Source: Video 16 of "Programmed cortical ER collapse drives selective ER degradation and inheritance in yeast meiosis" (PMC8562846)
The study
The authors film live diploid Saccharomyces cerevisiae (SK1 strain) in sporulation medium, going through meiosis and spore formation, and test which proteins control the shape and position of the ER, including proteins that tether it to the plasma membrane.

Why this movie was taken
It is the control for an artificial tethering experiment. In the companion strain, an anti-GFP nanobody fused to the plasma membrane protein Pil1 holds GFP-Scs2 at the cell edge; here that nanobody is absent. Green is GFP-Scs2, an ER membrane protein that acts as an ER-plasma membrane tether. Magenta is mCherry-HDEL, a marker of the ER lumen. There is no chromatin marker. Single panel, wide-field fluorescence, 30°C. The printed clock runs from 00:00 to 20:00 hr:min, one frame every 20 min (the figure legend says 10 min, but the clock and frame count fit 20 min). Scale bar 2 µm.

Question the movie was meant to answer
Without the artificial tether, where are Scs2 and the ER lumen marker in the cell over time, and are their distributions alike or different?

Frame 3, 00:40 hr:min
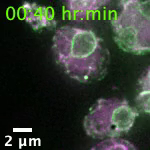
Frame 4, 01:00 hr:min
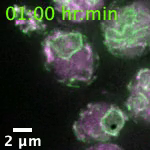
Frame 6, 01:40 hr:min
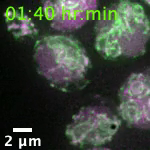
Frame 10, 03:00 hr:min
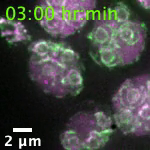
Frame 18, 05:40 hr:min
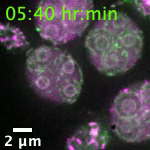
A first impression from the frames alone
HDEL-only puncta appear around meiosis II, hours before the large marker swap: possible selective ER turnover. Frames: a few small HDEL-rich, Scs2-poor puncta lie in or beside the haze compartment when ER is leaving the cortex and nuclei are dividing. The four-nucleus cell does not undergo its general swap until 08:40, so a vacuole rupture cannot explain these. Established: ER can be delivered to the vacuole by autophagy, where mCherry outlasts GFP. Inference: these may be pieces of ER taken up during meiosis II, an early and selective disposal route distinct from late bulk destruction. A lumen-rich vesicle or a non-ER mCherry aggregate is also possible.

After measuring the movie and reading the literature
Red-only ER-marker dots in one meiotic cell
In one of two sporulating yeast cells examined, a few dots rich in the ER-lumen marker and poor in the ER-membrane tether Scs2 cluster around the second meiotic division, but whether they are pieces of ER being digested was not testable here.

What the claim needs was mostly not testable: no vacuole membrane, Atg8 or mutant control is in these movies. The one runnable test of selectivity went against it. In the key frames, green-only spots are as common as red-only ones (20 against 18; 8 against 9 for strong spots).

As a sporulating yeast cell passes meiosis II it pulls most ER off the cortex. Dots with the lumen marker mCherry-HDEL but little GFP-Scs2 were reported at this time as possible early, selective ER disposal.

Such dots are clear in 1 of 2 cells counted. In the four-nucleus cell there were 18 red-only detections in frames 7-16, 4 in frames 1-6 and 0 in frames 17-23; a second wave begins at frame 24. The cluster held in 11 of 12 threshold settings, planted spots were recovered similarly in all windows, and the best dots appear in full-resolution brightness. But the statistics come from one cell and a window chosen by the claim, rest largely on the empty later frames, and faint dots are mostly missed. Seven of the 18 have a green-only spot within 6 pixels, as movement between exposures could give; nine have none within 11 pixels. The upper-right cell gave one detection in frames 5-22, with fainter dots visible by eye.

Their place is unclear. Eight of 18 lie in the most HDEL-rich region and four hug the cell edge. The published images are three-slice projections, so being inside the vacuole cannot be read.

The setting is known. The source paper shows Scs2 and other ER degraded by Atg1- and Atg40-dependent autophagy around and after collapse, with Atg8 dots on HDEL-marked ER. ERphagy bodies are therefore the leading guess, about 35%. They do not by themselves explain lost green: GFP from Scs2 survives in the vacuole, and published Atg40 autophagosomes favour the membrane protein Yop1 over HDEL. Leak-route bodies or aggregates are a close rival, because red haze exists before division. Ordinary ER patches and channel mismatch also remain.

No other movie cleanly repeats it. V18 shows rising red-only spots, but without a gap, with equally common green-only spots and a patchy green protein. V17 and V11 cannot test it; V1 shows no obvious red dots outside nuclei.

Figure 4B shows this experiment and marks no such dots; Figure S4A, which quantifies cortical retention, was not viewed. What remains new is small: in one cell, some HDEL dots lack Scs2 at meiosis II. Cause and selectivity are untested.

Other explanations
(1) mCherry-HDEL aggregates or endosomal/prevacuolar bodies on the leak route that fills the haze before meiosis (red 90-112 at f1 and f4 vs background 1-2). For: pre-existing haze, f1 dots, later bright peripheral red dots. Against: timing cluster. About 28%. (2) Ordinary living ER patches rich in lumen and poor in Scs2, including cortically retained islands. For: equal numbers of green-only patches; edge dots; source Fig. 2 text on lumen-positive islands. Against: 8 of 18 in haze. About 18%. (3) Motion or focus mismatch between separately taken channels. For: equal numbers of green-only spots; 7 of 18 with a green-only spot within 6 px, including all 5 in f11. Against: 9 of 18 have none within 11 px; red-only drops to 0 in f17-23 while green-only does not. About 13%. (4) Deconvolution, compression or noise. Against: luma peaks, clustering. About 6%. Vacuole rupture as cause is not favoured: dots precede the general swap, with no detections in f17-23, but without Vph1 it is not excluded by test.

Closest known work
Nearest: PMC8562846 (source, opened): ERphagy of Scs2 and Rtn1 around and after ER collapse, Atg1/Atg40-dependent, Atg8 dots on HDEL. Left as new: only that in one cell some HDEL dots lack Scs2 at meiosis II. PMC4163648 (opened): ssGFP-HDEL dots inside the vacuole in opi1 atg7 pep4 prb1 cells; same kind of dot, vegetative, with a membrane dye. PMC7335187 (opened): HDEL-marked Atg40/Atg8 puncta under rapamycin; Atg40 autophagosomes are enriched in Yop1 over GFP-HDEL, opposite to a lumen bias (though Scs2 was not the protein compared). PMC6711709 (opened by keyword): nuclear material excluded in meiosis II, removed at vacuolar lysis. PMC13720134 and PMC7744050 (opened by keyword): selective autophagy in gametogenesis; constitutive ER-phagy of membrane cargo; no matching dot in passages read. PMC13643140 seen only as a search hit.

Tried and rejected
Automatic tracking jumped between cells; discarded for hand-placed circles (28 px and 27 px radius), so edge distances are approximate. Whole-field counts mix cells and clock; not used for rates. Controls run: mirrored green-only count, threshold sweep, planted spots, partner distance. V17 and V11 rejected as tests because green is cortical. Other cells in the main movie were not counted separately.

